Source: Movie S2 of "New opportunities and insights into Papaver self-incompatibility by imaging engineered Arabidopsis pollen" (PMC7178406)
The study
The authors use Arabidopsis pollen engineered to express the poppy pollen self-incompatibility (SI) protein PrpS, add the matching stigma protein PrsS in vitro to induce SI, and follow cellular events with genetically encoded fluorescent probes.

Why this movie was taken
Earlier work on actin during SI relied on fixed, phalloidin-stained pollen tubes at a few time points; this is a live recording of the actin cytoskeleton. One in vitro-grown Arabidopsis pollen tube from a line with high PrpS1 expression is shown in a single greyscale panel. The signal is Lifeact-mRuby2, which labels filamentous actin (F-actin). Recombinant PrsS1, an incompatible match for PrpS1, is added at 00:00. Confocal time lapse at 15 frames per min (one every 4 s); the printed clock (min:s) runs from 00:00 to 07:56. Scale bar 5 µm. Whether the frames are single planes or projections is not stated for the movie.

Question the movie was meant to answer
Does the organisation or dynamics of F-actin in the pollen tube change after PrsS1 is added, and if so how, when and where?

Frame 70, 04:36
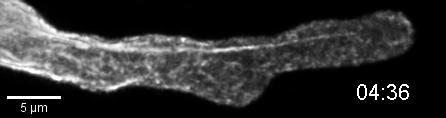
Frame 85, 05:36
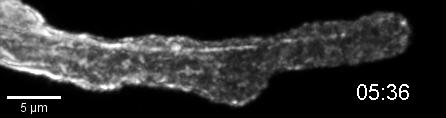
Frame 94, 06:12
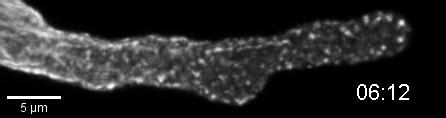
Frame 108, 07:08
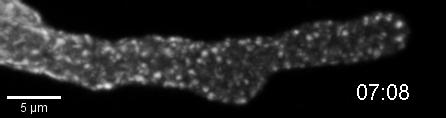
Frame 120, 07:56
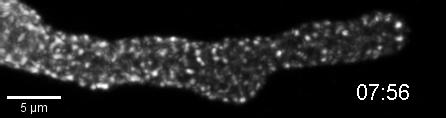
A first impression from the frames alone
One crosswise strand appears to resolve into two lasting foci near its two ends. Frames: a short strand lying across the tube is visible from 06:04 to 06:32. By 06:48 two round foci occupy about the positions of its two ends, roughly 1.2 µm apart, with a gap between them. Both can be followed to 07:56. Inference: this is a candidate filament-to-foci lineage. The middle is lost while the ends persist, as expected if ends are anchored or capped, or if filament material is drawn to the ends. It argues against foci forming only by random collection of drifting fragments. The frames between 06:32 and 06:48 are not on these sheets.

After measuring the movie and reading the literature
One actin strand vanishes between two lasting spots
In one pollen tube undergoing the poppy self-rejection response, a short crosswise actin strand linked two brighter spots, disappeared within one 4-second frame just as a slanting strand appeared beside it, and left the two spots behind; whether the strand made the spots is untested.

This concerns one strand in one tube. Two tests it needs cannot be run: a z-stack, to show that strand and spots touch, and a conserved-signal test, because frame sharpness varies nearly twofold. The population tests did not support a general rule.

After the matching stigma protein is added, actin cables break down and foci appear. A crosswise strand is present in 8 of 8 frames from 92 to 99, gone in frame 100, and two spots about 1.2 um apart at its end positions last to frame 120. That much of the first reader's observation is confirmed.

The frames the reader lacked change the meaning. While the strand was present its ends were already bright maxima, in 8 of 9 (upper) and 7 of 9 (lower) frames, against 7 % for random points. In the 11 frames before, they were present in only 2 and 5, and in frames 60-79 never. So the spots did not appear when the middle was lost, but I cannot show they came before the strand. As the upright strand falls from 50 to 9 to 8, an oblique strand from the upper spot rises from 14 to 32 to 58, ending well away from the lower spot. The simplest inference is release of the lower end and a swing about the upper. A different fibre is possible: some oblique signal exists at frame 96, and the bridge partly returns in frames 105-110. End signal does not step up at the loss; the lower spot brightens at frame 103.

Is it general? Of 52 spot pairs joined by a ridge for at least two frames, 8 ended with foci at both ends and an empty middle; 23 kept one end, 7 neither, and 19 had a focus at the middle. No chance level was computed. Short-strand detections show lower later signal at ends than middles, with a known bias, and the end excess of bridged pairs fades. A minority route is not excluded; a rule is not supported.

Depth is unknown: a tube of this outline is a maximum projection in Fig. 4E, so 'deep cytoplasm' is dropped.

The paper says filaments progress into foci in this movie but not how this strand behaves; Fig. 5B is too coarse in time. The nearest opened paper, from the same group, reports bundle fragments aggregating into foci in this line, 81 % by that route. What remains new is one unmerged pair at strand ends. Capping, anchoring and severing are all untested, and nothing here argues against aggregation.

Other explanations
1. Overlap of unrelated fibres and spots at different depths in a projection: about 22 %. For: likely maximum projection, V of fibres in frame 101, lower spot brightening only at frame 103. Against: end maxima in 15 of 18 end-frames during the strand against 7 % at random points.
2. Filament-to-foci lineage, strand material ending in the two foci (the reader's): about 15 %. For: end positions match to 1-2 px; 8 of 52 other bridged pairs, detected automatically, end with both foci and an empty middle. Against: the reciprocal oblique strand, no step gain in end signal, and 44 of 52 pairs without that outcome (one end only 23, neither 7; focus at the middle in 19). Over 231 non-independent short-strand detections later signal is lower at ends than middle (-0.18 after 8 frames), although skeleton ends are dim by construction; the same score on the target is +0.17 to +0.84. In 119 non-independent bridged-pair detections the end excess fades from 0.39 to 0.03 in 16 frames. No chance level was computed for 8 of 52, so it neither proves nor excludes a minority route.
3. Compression, drift or noise: under 3 %; strand in 8 of 8 frames, spots in 17 or more.

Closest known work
Nearest, opened: PMC9796540 (passages, its figures and Fig. S5 not viewed). Same rapid SI line and probe. Fig. 1f legend: a bundle fragments at 5 min 32 s and the fragments aggregate into one larger punctum by 8 min 44 s; 81 % of foci form from short fragments that aggregate; severed thick cables occasionally give small foci that coalesce; end-point density rises more than 500 %. Same: strand breakage and foci in the same minutes. Left as new: one pair of spots at the two ends of a strand that stay apart for over a minute. PMC3695568 (opened): S-specific foci in fixed Arabidopsis pollen, no lineage. PMC13098185 (opened at search words): same probe, no foci-formation passage found. PMC5614989 (search result only): fission-yeast nodes linked by captured, pulled and released filaments; analogy only. PMC6876572 (search result only): CAP and cofilin depolymerise filament ends in vitro.

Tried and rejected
Signal conservation: undecidable. Strand ends versus middle by skeleton (first attempt failed): went against an end rule. Bridged pairs: end excess fades. Distinct pairs: 8 of 52 match; among all 164 including single-frame detections 15, and 5 of 41 transverse. Frames 20-59 show no lasting end or middle excess overall, but 10 transverse bridged pairs there kept an end excess of 0.17 at 8 frames and 0.16 at 12, so a weak excess at transverse ends also occurs before foci form. Chance of foci at both ends of a 13 px vertical probe: 0.1-0.7 %, weakened by choosing the strand afterwards. Movie S1 has no actin channel.

